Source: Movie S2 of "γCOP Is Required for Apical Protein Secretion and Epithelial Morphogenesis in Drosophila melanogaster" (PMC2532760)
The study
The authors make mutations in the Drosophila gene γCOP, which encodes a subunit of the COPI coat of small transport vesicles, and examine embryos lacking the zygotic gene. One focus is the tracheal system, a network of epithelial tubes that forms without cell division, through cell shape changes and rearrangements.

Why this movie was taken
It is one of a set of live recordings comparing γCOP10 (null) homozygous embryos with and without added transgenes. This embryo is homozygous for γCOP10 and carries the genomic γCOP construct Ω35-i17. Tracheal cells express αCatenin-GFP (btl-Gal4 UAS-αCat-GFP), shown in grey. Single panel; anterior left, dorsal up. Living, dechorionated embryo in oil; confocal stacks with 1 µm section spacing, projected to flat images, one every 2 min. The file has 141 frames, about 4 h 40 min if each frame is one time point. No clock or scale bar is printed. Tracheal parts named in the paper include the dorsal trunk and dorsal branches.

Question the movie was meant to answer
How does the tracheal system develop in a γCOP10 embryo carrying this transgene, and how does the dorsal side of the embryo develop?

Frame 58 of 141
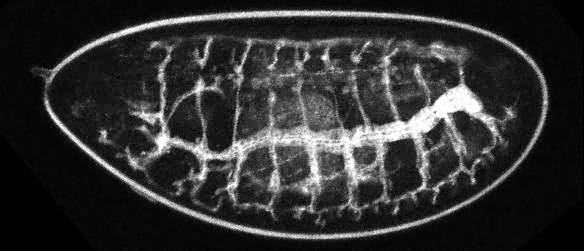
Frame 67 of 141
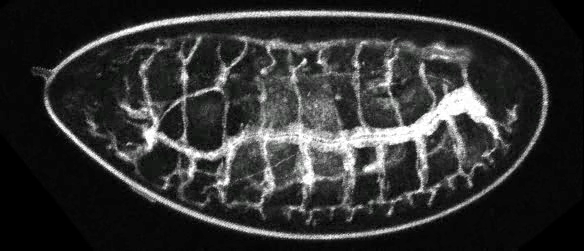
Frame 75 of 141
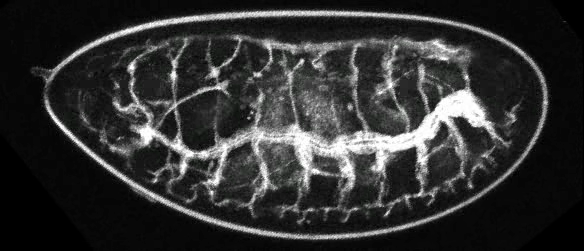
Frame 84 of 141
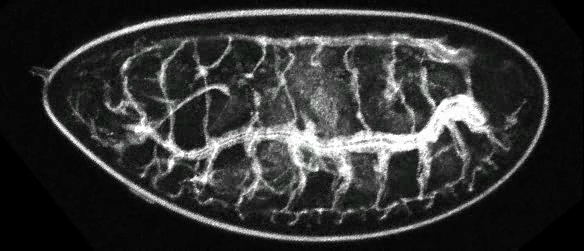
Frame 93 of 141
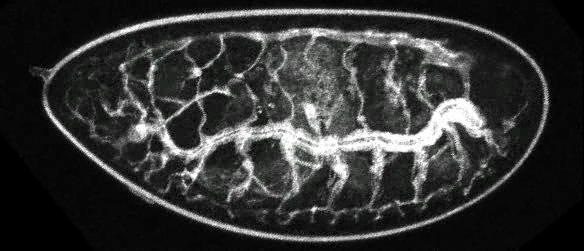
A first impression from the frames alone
The detached tip of the thin branch may travel to the neighbouring branch and settle on its stalk. Note 9 says the detached tip dims in place. In the close-ups, a compact round body near that tip's position (frames 57-67) instead appears to drift posteriorly and toward the trunk (69, 73, 75, 77, 81). It reaches the next stalk by about frame 84, and a bright node stays low on that stalk afterwards. If this is one object, a lost tip cell or its remnant may have moved about one branch spacing and docked on a neighbour. Alternatives are a hemocyte carrying engulfed GFP, a gut-borne particle, or a node intrinsic to the second stalk. A similar node appears on the following branch around frames 89-105, and a free round body lies beside the first stalk at frame 109, so some nodes may be stalk-cell bodies or passing hemocytes.

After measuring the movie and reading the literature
Glowing blob near broken airway: not its tip
A small glowing round body beside a broken airway branch does drift across and settle on the next branch, but it was first seen beside that second branch and only visited the broken one, while a spot at the lost tip's place stayed visible elsewhere, so it is more likely a wandering blood cell or a shed fragment than a tip cell that moved.

Limits first: one event in one embryo, no z-stack and no hemocyte, nuclear or cell-death marker, so the identity of the body cannot be settled.

The first reader suggested that the tip lost from a very thin dorsal branch travels to the next branch and settles on its stalk. The moving body is real. It is free and far above noise in 22 of 22 frames from 57 to 78. From frame 69 it moves posteriorly and toward the trunk, reaches the next stalk at 79-82 and stays as a bright node. The stalk hardly moves, and the gut patch shifts only one way, so neither explains the trip.

The start does not fit. At frame 57 the body lies 9 px from the very stalk on which it later docks. It moves out to 21 px, beside the broken stump, and then comes back. Meanwhile a second, dimmer spot remains at the lost tip's place, 14-18 px away, in 11 of 11 frames from 57 to 67, brighter than anything else in its band. This spot is weak against the brighter gut texture (11 of 22 frames over 57-78), so the point rests on the earlier frames. Docking is also not final: the body steps off at 106-109 and rejoins by about 113.

Other movies give mixed support. Small free bodies appear near branches in S1 and S4 but not clearly in S3, and a cluster of puncta passes another branch in the present embryo. None repeats the exact event (0 of 3). In S1, 0 of 3 detached tips move to a neighbour's lower stalk, but one stretches and touches a neighbouring branch, so detached tracheal pieces can reach neighbours by another route.

The best guess is a hemocyte carrying bright debris, at about even odds. Stage 15 hemocytes wander locally, but at about 2.8 um/min, faster than the 0.78 px/min here. The strongest rival is a fragment shed by the posterior branch, which carries a lump at the right height just before the body appears. I could not show the body arriving from elsewhere (0 of 6 frames). Contact may also be only overlap in projection.

The source paper calls this embryo's trachea normal and, in the text passages, Figures 4-6 and supplement searched, does not describe such a body. The value of this check is a correction: this event should not be counted as a tip cell joining a neighbour.

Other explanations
1. Fragment or extruded cell shed by the POSTERIOR branch and later rejoining it, about 0.3. For: a lump lies in that branch at the same height just before the free body appears, and the earlier arrival track failed. Against: renewed detachment and return at 106-113; the cause of a directed round trip is unclear.
2. Gut-borne or other particle overlapping in projection, about 0.12. For: no depth. Against: its path does not follow the gut patch and it holds its place at the stalk for over 20 frames.
3. The detached tip relocating (first reader), about 0.05. Against: tip spot and body coexist in 11 of 11 frames 57-67; the body is first seen at the other branch. For, or left open: the tip spot is dim and fails against gut texture in 11 of 22 frames; in S1, 1 of 3 detached tips does reach a neighbouring branch, by stretching at the dorsal front. S1 tips are usually larger or brighter, but the two measured overlap the body's range late on (3,596 at width 5.3 px, frame 100), so size alone does not decide.
4. Node intrinsic to the second stalk, about 0.02. Against: the same object is seen up to 21 px off the stalk.
5. Noise or compression, about 0.01: 22 of 22 frames far above the null.

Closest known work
Nearest opened: PMC5695906, stage 15 embryonic hemocytes move locally at random at about 2.76 um/min with brief contacts. Same: local wandering. Different: marked hemocytes, faster, trachea not studied. PMC7612538: macrophages with different loads of engulfed corpses remain motile; no tracheal case in the passages read. PMC6399233: cites under 3% tracheal cell death in wild type; the cited Baer et al. 2010 was not read. PMC8803062: btl reporters; no hemocyte expression found with the words searched. PMC2532760 (source): broken dorsal branches in the mutant. Left as new: only one described round trip of an unidentified body; the wandering itself is ordinary if it is a hemocyte.

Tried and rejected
Dropped: the body arriving from the posterior side at 46-51 (0 of 6 frames above surroundings). Dropped: 'detached tips never reach a neighbour' (1 of 3 in S1 does touch one). Dropped: size as proof against a tip cell. First noise estimate included a stalk and was replaced. Gut shift after frame 78 (large y values) not used, because the texture changes. Extra brightness on docking not used, because projection type is unknown. Free bodies in S1, S3 and S4 were looked for by eye on selected frames, not with an automatic detector, so their absence in S3 is weak. Literature searches gave no direct match.

